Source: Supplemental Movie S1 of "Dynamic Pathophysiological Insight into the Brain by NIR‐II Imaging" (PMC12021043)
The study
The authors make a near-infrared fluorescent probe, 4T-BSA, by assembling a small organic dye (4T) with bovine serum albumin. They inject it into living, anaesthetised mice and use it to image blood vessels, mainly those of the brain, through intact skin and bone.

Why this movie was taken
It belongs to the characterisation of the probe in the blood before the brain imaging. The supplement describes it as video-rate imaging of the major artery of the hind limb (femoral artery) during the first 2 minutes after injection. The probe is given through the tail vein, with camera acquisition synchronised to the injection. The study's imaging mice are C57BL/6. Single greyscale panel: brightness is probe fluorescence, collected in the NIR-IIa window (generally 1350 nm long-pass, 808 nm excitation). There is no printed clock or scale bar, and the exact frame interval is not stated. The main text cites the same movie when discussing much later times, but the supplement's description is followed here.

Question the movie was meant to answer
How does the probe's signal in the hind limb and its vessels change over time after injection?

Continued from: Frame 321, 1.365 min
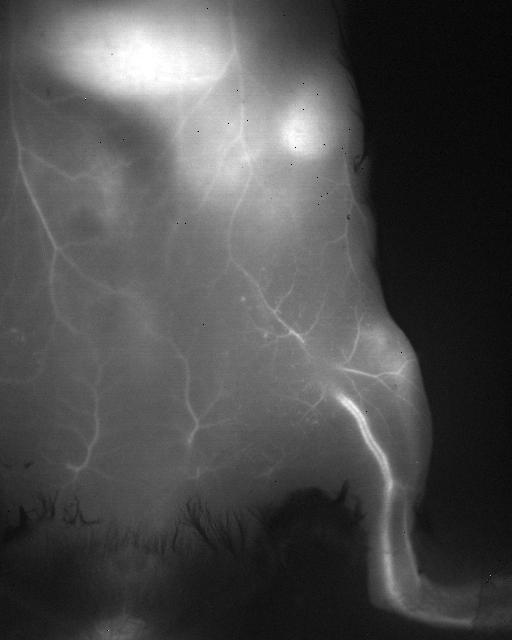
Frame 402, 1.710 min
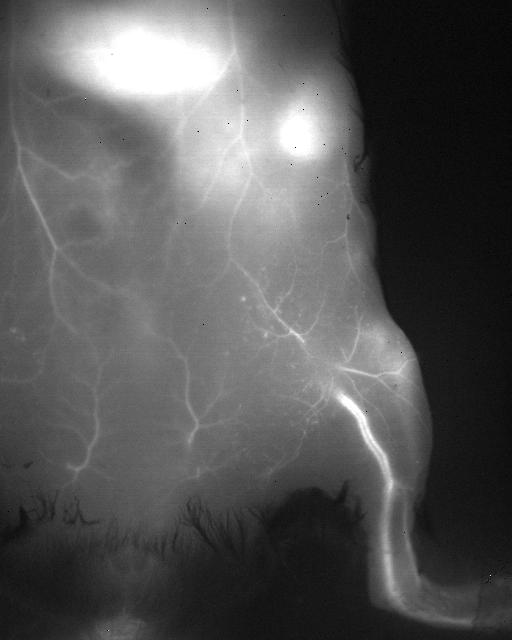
The rise of 4T-BSA in the blood is levelling off. Over about 20 seconds the unsaturated parts of the liver-like organ, flank organ, belly, knee and leg all gain by only about 1.1 to 1.2, and most of that comes before about 1.57 min, including a last small step near 1.5 min. The saturated areas of the two bright organs widen a great deal, but a modest shared rise lifts much of their bright surface past the camera's ceiling, so this is not evidence of uptake. If the mouse lies belly-up, as the epigastric vessels suggest, the flank organ sits on its left side and spleen becomes likelier; both organs are rich in blood, which is enough to explain their brightness.

A beaded branch running from the groin along the inner thigh can now be followed, and nearby spots sharpen. The main leg vessel also begins to saturate, but its unsaturated part near the ankle gains slightly, so the plasma level has not begun to fall. The vessel edges remain crisp, arguing against widespread leakage. A loop near the abdominal midline repeatedly dims and recovers over several seconds, slower than breathing, probably as gut contracts or shifts.

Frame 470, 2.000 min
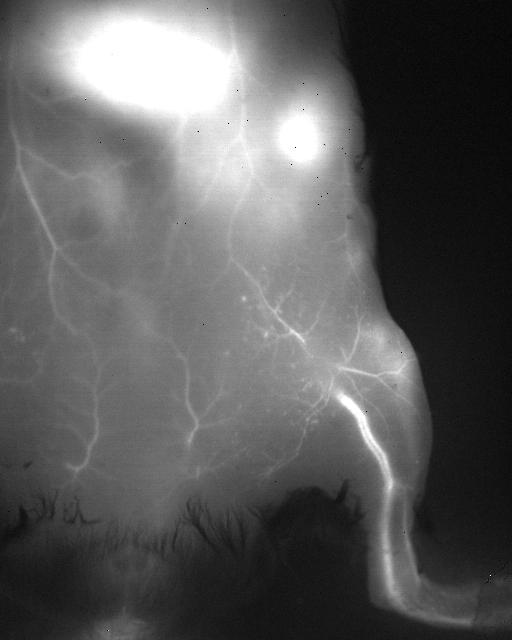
The circulation is close to a steady distribution of 4T-BSA, and the largest change now is a breath. As the mouse inhales, the liver-like organ drops tailward and the compact flank organ shifts less, as a descending diaphragm would cause. Inspiration is brief, recurring after about 1.3 seconds with a longer rest between, a rhythm compatible with anaesthesia. The epigastric branches stay nearly in place but blur, probably because the body wall lifts out of focus.

Compared at rest between breaths, unsaturated tissue throughout the trunk and leg has gained only a few percent since 1.710 min. The saturated areas of both organs have grown by about a third, but that follows from the same small rise near the camera's ceiling and does not show continuing uptake.

The leg artery shows no clear fall: its upper part is saturated, and its unsaturated part near the ankle is almost level. The knee, groin and inner-thigh branches remain sharp. The probe therefore still largely marks blood at two minutes, with no visible sign of rapid clearance or gross leakage. The paired leg vessels are probably artery and vein, judged by their different filling times, although venous flow direction was never seen.

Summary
The heart delivers 4T-BSA from the tail vein through the lungs and aorta to the leg artery, then to capillaries and veins. At 0.000 min no vessel showed. The artery began filling trunk-first at 0.009 min and was continuous to the ankle by 0.017 min. Knee and ankle tissue followed, and a second strand right beside the artery, probably its companion vein, became clear by 0.055 min and overtook it by about 0.07 min, roughly three seconds behind the artery.

Probe arrived in pulses rather than one bolus. An early central bed, possibly kidney, peaked and dimmed, then rose again around 0.10 min with the leg artery. A larger surge came at about 0.56 min: pelvic midline and tail base first, then central bed and artery, then knee and flank, then liver-like organ and leg vein. By 0.367 min branching body-wall, groin and knee vessels had appeared, and they joined into a network by about 1 min. From 0.367 min all beds gained by similar factors, and the rise levelled off after about 1.57 min. The brightest organs and the upper leg vessel saturated the camera. Breathing moved the upper abdominal organs about every 1.3 s, and a midline loop, probably gut, dimmed and recovered over several seconds.

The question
The movie answers this partly. Hind-limb signal rises from no visible vessel (0.000 min) to a filled artery (0.009–0.017 min), knee and ankle tissue next, and a companion vein half-filled at about 0.06 min. It then climbs slowly, jumps at about 0.56 min, keeps rising to about 1.57 min and is nearly level to 2.000 min. Between 0.367 and 2.000 min the ankle artery, measured above nearby tissue, gains about fourfold. It shows no sustained fall within two minutes, and sharp knee, groin and thigh branches show that much of the probe remains in vessels. The movie cannot give clearance or true concentration: nearby tissue adds light, bright regions saturate, venous flow direction was never visible, and times rest on frame number.

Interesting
1. Delivery looks staged. Twice, a glow on the pelvic midline, with the lower belly and tail base, preceded a rise in the central bed and leg artery by about 1.5 s, at about 0.07 then 0.10 min and at about 0.54 then 0.56 min. The staggered order argues against a camera change. Separate pushes of the syringe or washout from the tail vein could explain it; which one is a guess. Log the syringe and take timed blood samples.

2. The leg vein lags its artery by about three seconds both on first filling and in the later surge. I am confident of the lag and fairly confident of the artery and vein identities. It could become a measure of transit through the leg's capillaries. Image faster, warm or dilate one limb and ask whether the lag shortens.

3. Bright spots cluster beside groin vessels and sharpen through the second minute. They could be skin or fat-pad microvessels seen end-on, lymphatic structures, or local leakage. The spots are clear; their identity is a guess. Co-inject a large vascular dextran, magnify, and stain for endothelial and lymphatic markers.

